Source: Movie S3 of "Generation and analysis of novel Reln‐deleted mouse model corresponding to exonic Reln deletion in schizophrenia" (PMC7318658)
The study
The authors use CRISPR/Cas9 to make a C57BL/6J mouse line (Reln-del) with a FLAG tag and stop codon inserted in exon 52 of Reln, modelled on a deletion found in a person with schizophrenia. Reln encodes reelin, a large extracellular matrix protein. They examine the mice's behaviour, brain histology and cultured neurons.

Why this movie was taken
It is one of three time-lapse movies of cerebellar reaggregation cultures, one each for wild-type, heterozygous and homozygous mice; this one is heterozygous. Cerebellar granule neurons from postnatal mice are reaggregated in culture and imaged on an IncuCyte Zoom. The greyscale image has no fluorescent marker or colour code. Single panel, field 0.85 x 0.63 mm, scale bar 200 µm. The printed clock runs from day 0, 0:00 to day 3, 3:15, which works out at about 15 min per frame.

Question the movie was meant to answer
What do heterozygous Reln-del cerebellar cells and aggregates do over about three days in culture, and how does this compare with the other genotypes?

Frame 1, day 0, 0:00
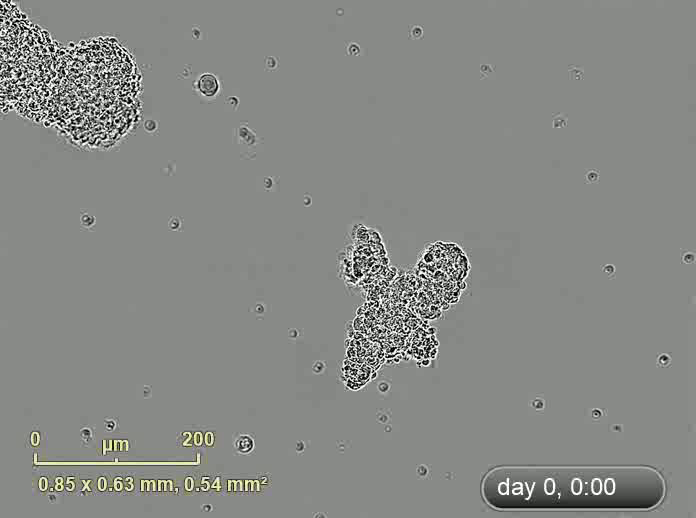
These are postnatal mouse cerebellar cells, mostly granule neurons, which were dissociated and allowed to stick back together. In similar cultures, adhesion molecules such as N-cadherin and L1 hold the cells in clumps. Once a clump attaches to a permissive substrate, its neurons send neurites outward, and cell bodies then leave along these or along glial fibres. Granule neurons also secrete reelin, which acts through the receptors ApoER2 and VLDLR and the adaptor Dab1 to influence the cytoskeleton and adhesion, most famously in positioning Purkinje cells. These heterozygous cells keep one intact Reln allele, so the experiment asks whether outgrowth, migration and clump behaviour survive a reduced dose, a question only the other genotypes' movies can settle.

At this point the cells have aggregated but not yet spread. The central aggregate, about 200 µm long, is lobed, probably because several smaller clumps have joined without rounding into one sphere. Individual round cell bodies still bulge from its edge, and no neurites are visible there or on the larger aggregate nearby. Scattered single cells are also round and processless; a few much larger ones may be another cell type or swollen, dying cells, which cannot be decided without a marker.

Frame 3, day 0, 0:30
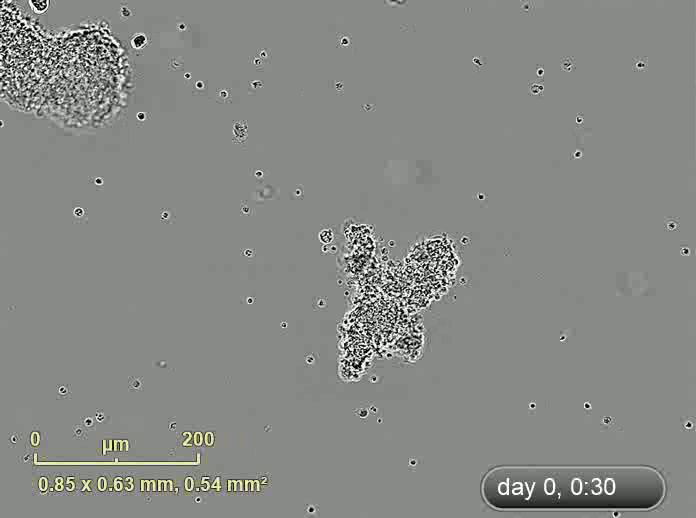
The culture is still settling, and neurite outgrowth has not visibly begun. The small single cells keep their spacing relative to one another, the whole field having shifted slightly, so they are probably resting on or already weakly stuck to the substrate. The large round cells do not stay put: those present at the start are gone from their places, and one now sits beside the central aggregate. Half an hour is too short for a processless cell to crawl that far, so they are probably loose and carried by the medium, which still does not tell us whether they are alive.

The central aggregate keeps its lobes, so its cells stay together without rounding up. More small round cells now lie around its margin; they may have settled there or come off it, but they lack processes, so this is not evidence of migration. The larger aggregate moves a little relative to the single cells, perhaps because it is not firmly anchored. Its blurred edge is partly a focus change, not necessarily spreading.

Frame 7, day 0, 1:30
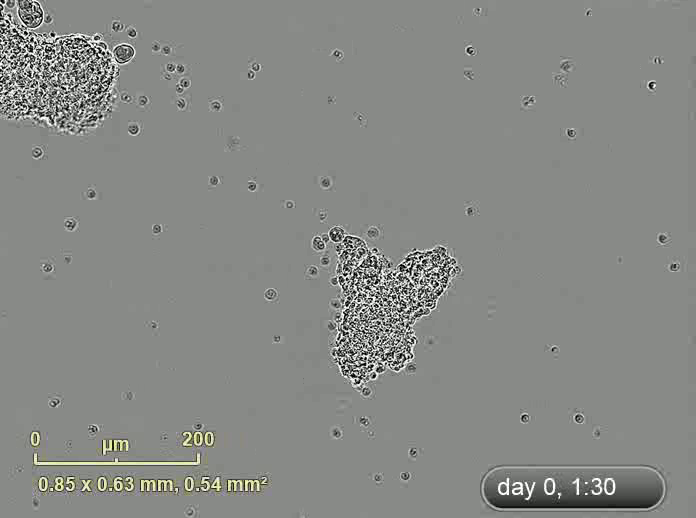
The central aggregate is now remodelling itself: its lobes are merging into one more compact mass. The notch between the two lower lobes and the waist along the opposite flank fill in gradually over the hour, while the clump keeps nearly the same length, about 200 µm, and nearly the same footprint, about 21,000 µm². Only the cleft between the upper lobes remains deep. This fits cell rearrangement driven by adhesion and cortical tension. In other aggregates, cadherin contacts and actomyosin let cells exchange neighbours and reduce exposed surface, much as a viscous drop rounds up. Settling or flattening onto the substrate could also fill the gaps, but it should enlarge the footprint, and no clear enlargement is seen.

Two large round cells have stayed beside the upper lobe for most of the interval, so they are probably now attached there. No neurites are visible, and isolated cells remain round; their larger appearance now is mainly a focus change, not growth. Early cohesion is therefore evident in this heterozygous culture, before any visible outgrowth.

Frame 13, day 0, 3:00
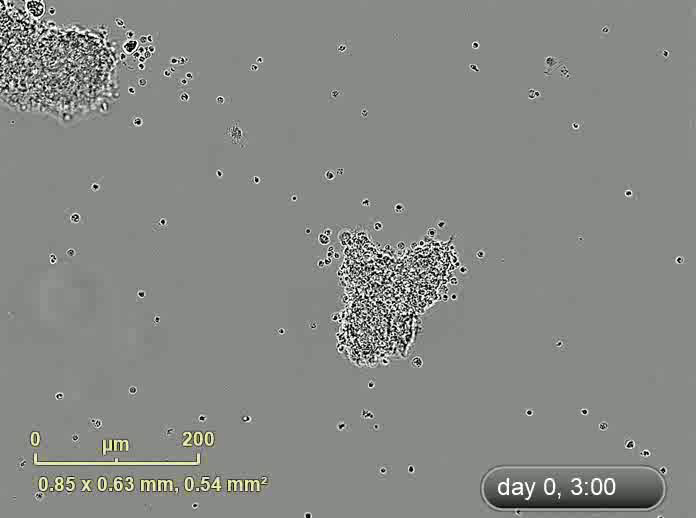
The central aggregate is still compacting. The deep cleft between its upper lobes becomes a shallow concavity, mostly between about 1:45 and 2:00 and more slowly after that, and the clump now begins to shorten, its lower tip drawing in by roughly 20 µm while the footprint stays about the same. Once the lobes touch, cell-cell adhesion probably zips them together from the base of the cleft, and cortical tension pulls in the tips. The constant footprint argues against much flattening onto the substrate.

At the same time, small round cells collect just outside the margin, especially along the upper lobe away from the large cells, and a few lie farther out above the clump. Their concentration there suggests that the aggregate is losing loosely held cells, although settling from the medium remains possible. They show no clear processes, so neuronal migration is not established. A single short spike at that lobe's tip may be an early protrusion, but it is visible only now.

The two large cells remain near the other lobe, supporting attachment. Isolated cells look smaller and sharper mainly because of focus, and most remain round.

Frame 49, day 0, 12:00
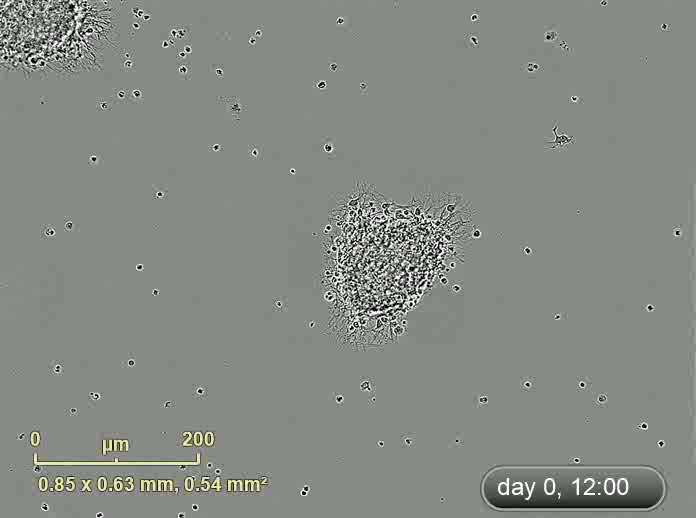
The heterozygous neurons have switched from clump compaction to outgrowth. Fine processes appear at the upper lobes and lower corner between about 4:00 and 5:00, then thicken and lengthen into a fringe, roughly 30 to 40 µm deep in places by 12:00. The spike seen at 3:00 was probably an early protrusion, since processes multiply there. Outgrowth is sparsest along the lower oblique flank. Underneath, growth cones are probably gripping the substrate through adhesion receptors while actin and microtubules extend them.

By 10:30, straight fibres span the shallow concavity between the former lobes, suggesting neurites or bundles under tension. Cell bodies already sit in the fringe beyond the dense core at two corners by then, and more do so at the lower end by 12:00. This fits early migration along processes, although flattening of the margin could also expose them.

The larger aggregate starts later: its first wisps show at about 9:00 and form a clear fringe by 10:30 to 12:00. Most isolated cells stay round, but one that appeared by 4:30 becomes branched, so it is alive; its type is unknown.

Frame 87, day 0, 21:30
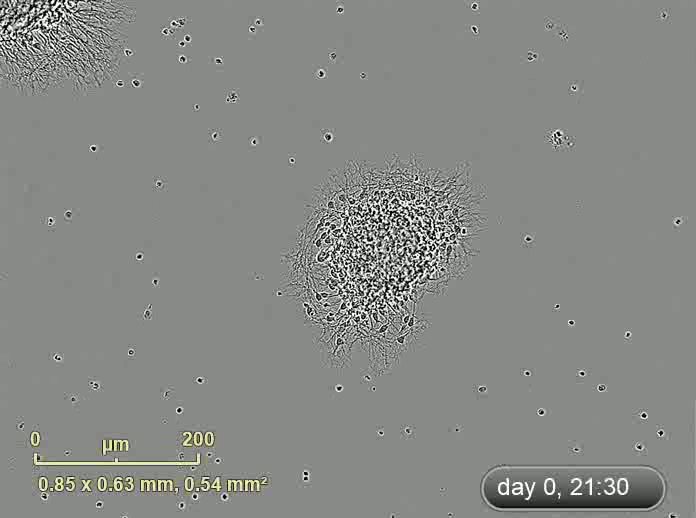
The neurons are now invading their own outgrowth. Neurites lengthen first, with the concave upper margin filled by about 16:45 to 18:15, and cell bodies follow. Single somata stand in the fringe on the flank away from the oblique edge by 18:15; more join them by 20:00, and many become oval or teardrop-shaped with visible processes. The sharp lower edge of the core also loosens into separate cells. This strengthens the case for migration over simple flattening: in other granule-cell cultures, a leading process advances and cytoskeletal motors pull the nucleus after it. Neurites probably provide the tracks, though glial fibres cannot be excluded.

Some fibres curve along the margin, suggesting adhesion between neighbouring neurites, whereas the larger aggregate sends out long, mostly radial ones. The oblique flank still lags. One intact Reln allele therefore permits outgrowth and apparent migration, but not necessarily at wild-type rates.

The branched isolated cell retracts and ends as a granular cluster, so it has probably degenerated.

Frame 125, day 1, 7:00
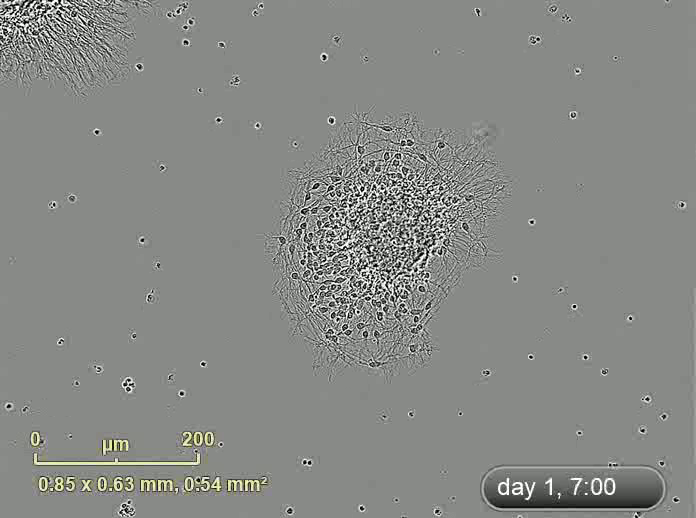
The neurons are now dispersing from the central aggregate, turning a heaped clump into a thin, connected sheet. The dense core shrinks as many more separate, oval somata appear around it, first on the flank opposite the oblique edge (clear by day 1, 2:15), then more broadly. This sustained outward spread favours migration, though thinning of the core also exposes cells.

Neurites still lead: allowing for stage drift, the outer edge advances roughly 20 to 40 µm in 9.5 hours, and most somata stay inside it. Some somata lie on curved fibres near the margin, suggesting that neurons also move sideways along neurites, probably by pulling the nucleus forward in short steps. The oblique flank remains the laggard. Fibres stretch across its corner and a few cells follow from about 3:00, but it gains only about 20 µm and stays indented as a notch between its neighbours.

The larger aggregate keeps a radial fringe with few distinct somata, so dispersal differs between aggregates of one genotype. Its size or density may matter, which complicates attributing timing to reelin dose.

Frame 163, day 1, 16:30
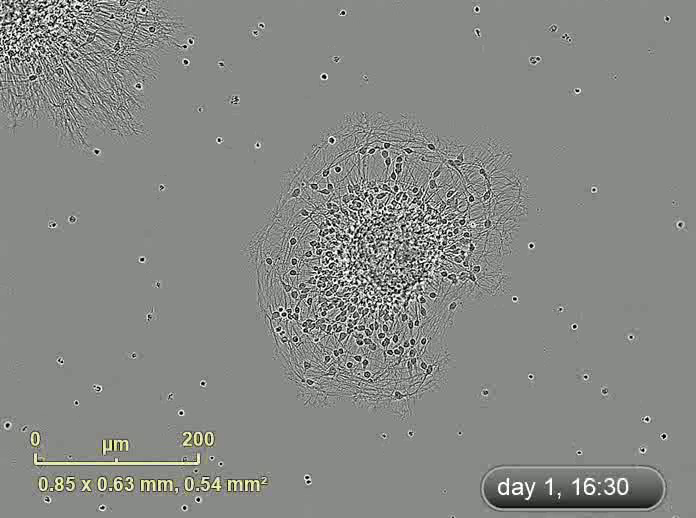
The neurons keep dispersing, and the outgrowth is now sorting into a dense core, a fibre-rich zone and an outer belt of cells. From about 11:45, somata along the upper margin stand apart from the core, with straight radial fibres between. By 13:15 to 15:00, more sit on a long curved bundle just inside the edge. In granule-cell microexplants, neurons migrate outward along radial neurites, then can turn perpendicular to them. A similar turn is plausible here, though individual turns cannot be followed.

Corrected for stage drift, most of the edge advances only about 15 to 25 µm in 9.5 hours, and neurites still lead. The oblique flank remains notched and its deepest part gains only about 10 µm; tension in neurites bridging it may hold it back.

The larger aggregate's radial fringe lengthens by roughly 20 to 45 µm, and distinct somata appear in its inner part from about 11:30. Its cells therefore disperse later rather than not at all, although the fringe also overruns some isolated cells already lying there.

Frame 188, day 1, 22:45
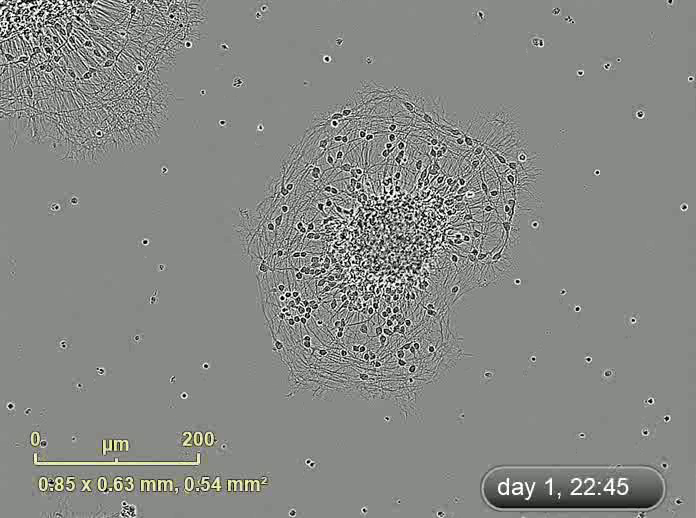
The neurons keep emptying the central core, but they are now gathering in particular places rather than spreading evenly. The core shrinks further and radial fibres are more exposed around its upper side, where somata stand well apart. On the upper and notch-side margin, elongated cells lie along a curved bundle that becomes more continuous from about 20:45. This strengthens the case for travel along tangential neurites, probably bundled by adhesion between axons.

On the opposite flank, a few round somata at 16:30 grow into a loose group of a dozen or more. Their neurons may be stalling and sticking together as cell-cell adhesion outcompetes the substrate; rounding before death is an alternative.

Corrected for drift, the edge mostly advances only about 6 to 15 µm, with the most, about 20 to 25 µm, beneath the core. The notch persists with its nearby soma almost stationary. The larger aggregate's fringe gains roughly 35 µm, more somata enter it, and crosswise fibres now intersect its radial ones. It therefore seems to be reaching the tangential stage later, which favours a difference in timing between aggregates over a different behaviour.

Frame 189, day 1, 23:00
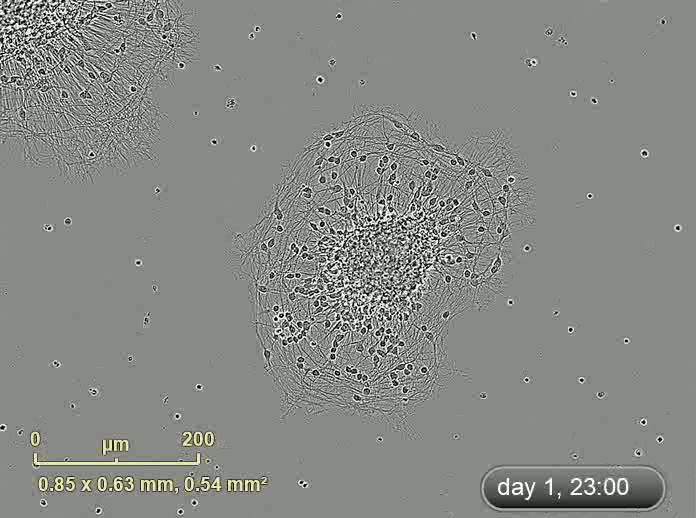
Neurons on the marginal bundles are moving along them individually, even within 15 minutes. Taking isolated cells as fixed points removes the stage shift of nearly 30 µm. On the bundle bordering the notch, two elongated somata that stood apart at 22:45 now lie almost end to end, each displaced roughly 10 to 20 µm from opposite sides. Along the upper margin, a couple of spindle-shaped somata shift about 10 µm toward the top while neighbours on the same bundle barely move.

Uneven movement in opposite directions argues against the sheet simply stretching and supports tangential migration, although two snapshots do not reveal the turn from radial travel. In other granule-cell cultures, nuclei advance in bursts as actomyosin and microtubule motors pull them into the leading process. Contraction of a shared neurite could also have drawn the notch pair together.

The core, rounded group, notch and larger aggregate's fringe show no clear change, so bulk dispersal is much slower than these individual steps.

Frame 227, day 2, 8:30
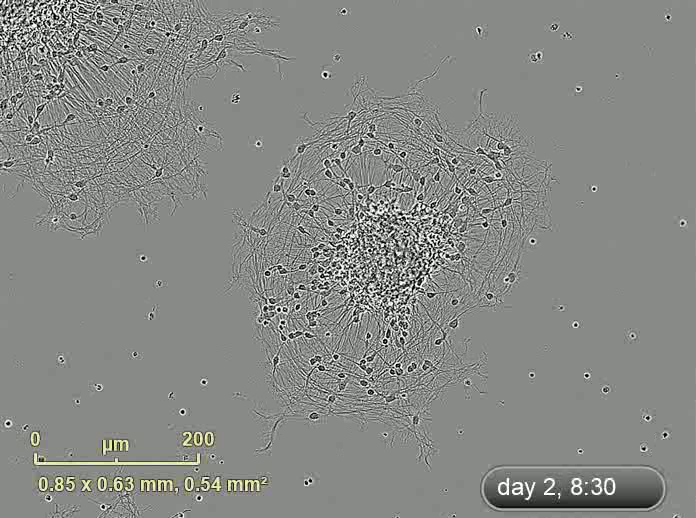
The heterozygous neurons are switching from advancing as a sheet to extending separate strands. Most of the central aggregate's margin gains little ground, about 10 to 20 µm, but small tufts at its lower corners lengthen from about day 2, 2:15 and processes break out at other points, and the longest now project roughly 40 to 70 µm with branched tips. Bundled neurites probably stay bound within the marginal arcs, while a few growth cones escape and their axons stick together into strands.

Somata keep emptying the zone beneath the core, leaving bare radial fibres, a radial file of cells and a more populated outer belt. The core itself shrinks little. The rounded group loosens from about 1:00 to 3:00 into smaller clusters and short chains, which favours temporary stalling over death for many of its cells, though a few remain round and bright.

The larger aggregate extends fastest: one strand gains about 110 µm, with somata following inside it, and its lower fringe becomes a criss-cross mesh. This supports delayed rather than absent dispersal. The notch persists.

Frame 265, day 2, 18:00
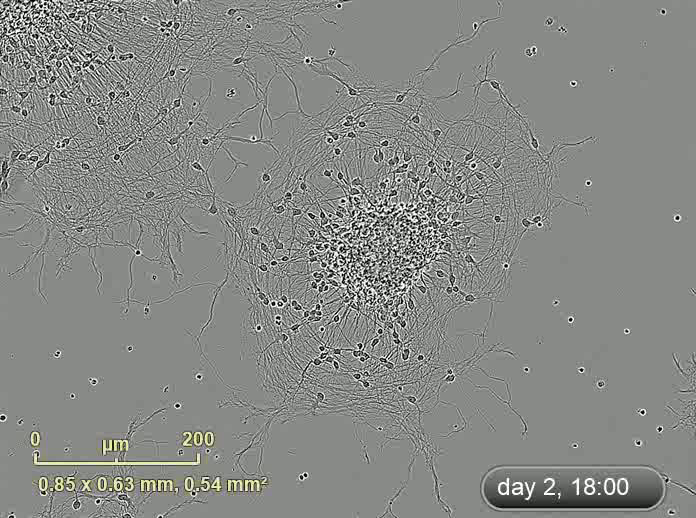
The neurons are now linking the two aggregates into one network and beginning to use the link. A strand from the larger aggregate crosses the gap between about day 2, 10:30 and 11:00 and joins processes of the central aggregate beside a soma waiting at its margin; the bundle then thickens. Growth cones that meet another neurite often adhere and follow it, and here the result works as a track. A soma from the central aggregate's margin reaches the bridge from about 14:30 and travels roughly 75 µm in 3.5 hours, just over 20 µm per hour, to near its far end by 18:00. It overtakes the waiting soma, which has advanced only a little way onto the bridge. Another strand reaches the central aggregate's upper margin.

Elsewhere, strands outrun a nearly stationary sheet edge, gaining roughly 65 to 90 µm after drift correction, and elongated somata enter the strands at the upper corner on the notch side. The notch persists, though branching processes now extend from its lower border, and outgrowth from another source enters the field facing it.

The core hardly shrinks. Several marginal arcs hold fewer somata, while cells beneath the core line up farther inside the edge, so some neurons may be moving sideways or back inward. Net emptying has therefore slowed even though outgrowth and migration continue with one intact Reln allele.

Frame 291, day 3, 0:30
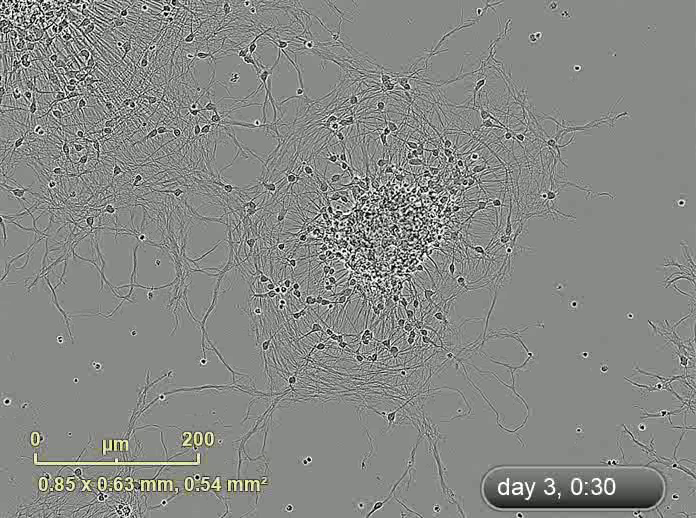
The neurons are now consolidating a network: strands meet, fasten together and carry cell bodies. The soma that had nearly crossed the bridge moves about 25 µm farther by 19:00, into the larger aggregate's outgrowth, where it meets a soma coming the other way at about 20:00, so the link carries neurons between aggregates. A strand from the central aggregate's lower corner links with outgrowth from a third source by about 21:15, and branching processes from another source advance toward the notch. The facing fringes of the two aggregates merge over a longer front. Below the larger aggregate, strands lengthen by up to roughly 75 µm and join crosswise into loops, as expected if growth cones adhere to and follow neighbouring axons.

The soma at the base of a lower strand at 18:00 descends it continuously and ends about 160 µm farther out, roughly 25 µm per hour, close to the 30 µm per hour mean nuclear speed of cultured granule neurons elsewhere [PMC4289176]. A second soma takes a side branch there, then stalls from about 21:45. Along the upper margin, four or five somata gather where a strand originates, perhaps queuing on shared fibres.

The core and notch barely change. Beneath the core, the cell belt keeps its distance while the fibre arcs outside it are nearly bare, so most of these cells seem to have stalled.

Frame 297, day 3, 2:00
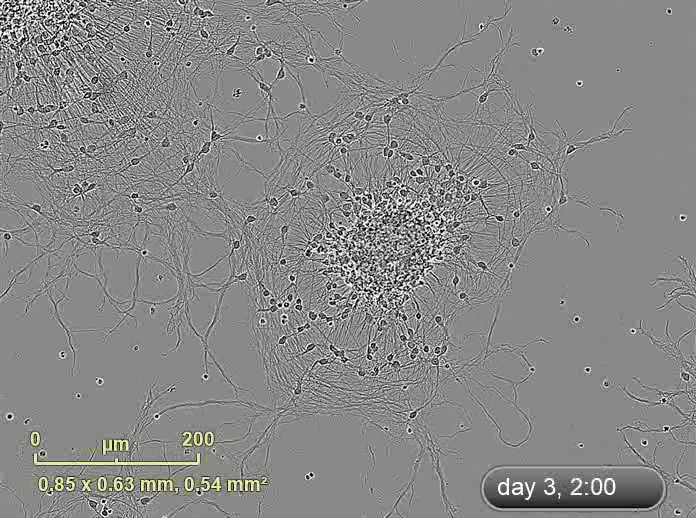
The neurons are moving individually through a network whose overall layout is now nearly fixed. Once stage drift is removed, the soma that had stalled on a side branch below the central aggregate turns back, retracing roughly 30 µm toward the aggregate at about 20 µm per hour and reaching the base of the descending strands. On the side opposite the larger aggregate, another leaves the junction at the margin and advances about 20 to 25 µm onto the outgoing strand. Neighbours on the same fibres hardly move, so the network is not simply being stretched. Nuclei are probably being pulled in bursts along neurites, with other cells paused between steps.

Two somata from the central aggregate's margin, each moving about 25 to 30 µm, now stand where strands leave for the larger aggregate, so the link is still recruiting neurons. Several free strand tips gain only about 15 to 20 µm, as expected of growth cones still exploring.

The core and notch look essentially unchanged. The soma that descended the lower strand has left the field with the drift, so I cannot test whether its fast migration continued.

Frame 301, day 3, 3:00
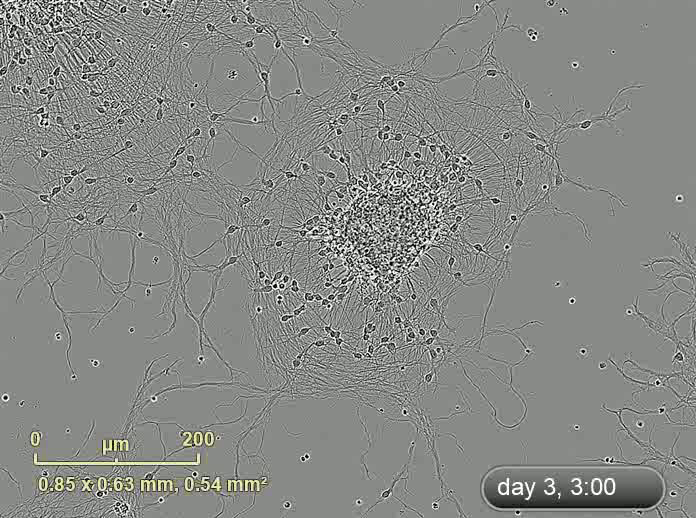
The neurons keep stepping along an almost fixed network, with one pathfinding soma extending the migration seen earlier. With stage drift removed, the soma that had entered the strand opposite the larger aggregate advances another 20 to 25 µm, so it has held about 20 µm per hour for two hours. On the margin nearby, somata go separate ways: one moves about 15 µm into the upper strand, two move about 10 to 20 µm the other way, toward the junction that the pathfinder left, and a neighbour stays put. Shared neurites probably act as two-way tracks, with each nucleus pulled forward separately.

Not all movement is outward. The soma that turned back below the central aggregate leaves the base of the descending strands and travels another 30 µm or so inward, holding its speed, while a cell from the belt beneath the core comes out toward it. Another soma on that margin ends about 10 to 15 µm farther inside. Neurons can therefore reverse on these fibres rather than only disperse. A free strand tip gains about 20 µm.

The core, notch and rounded group look unchanged, so net emptying remains stalled although individual motility persists with one intact Reln allele.

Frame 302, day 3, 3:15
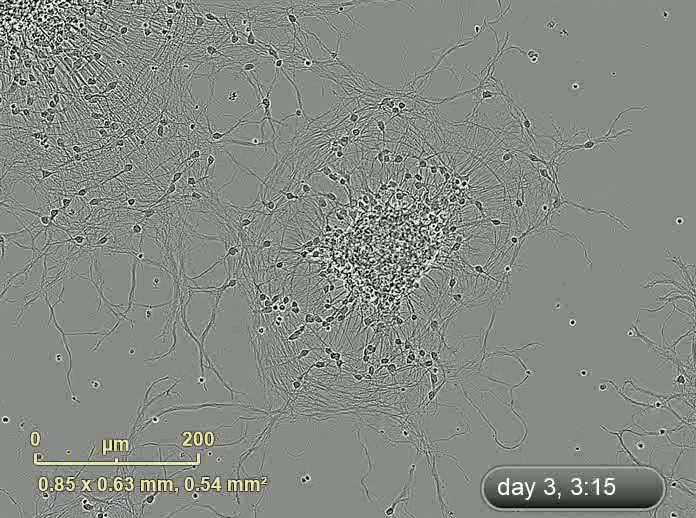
The neurons are still taking individual steps along a network whose overall layout stays fixed over these last 15 minutes. With nearly 30 µm of stage drift removed, the core, notch and linking strands hold their positions. Just beneath the core, beside the rounded group, two spindle-shaped somata that stood slightly apart now form one elongated profile, the outer one having moved roughly 10 µm back toward the other. That fits a nuclear step along a shared neurite, although contraction of the fibre between them could do the same.

The pathfinding soma on the outer strand shifts only about 5 µm outward, close to measurement error but compatible with its earlier 20 µm per hour. Several free tips gain 5 to 10 µm, so growth cones are probably still active.

Over three days, these heterozygous neurons compact, extend neurites, disperse and form a network. Whether one Reln allele alters their timing or patterning requires comparison with replicate cultures of the other genotypes.

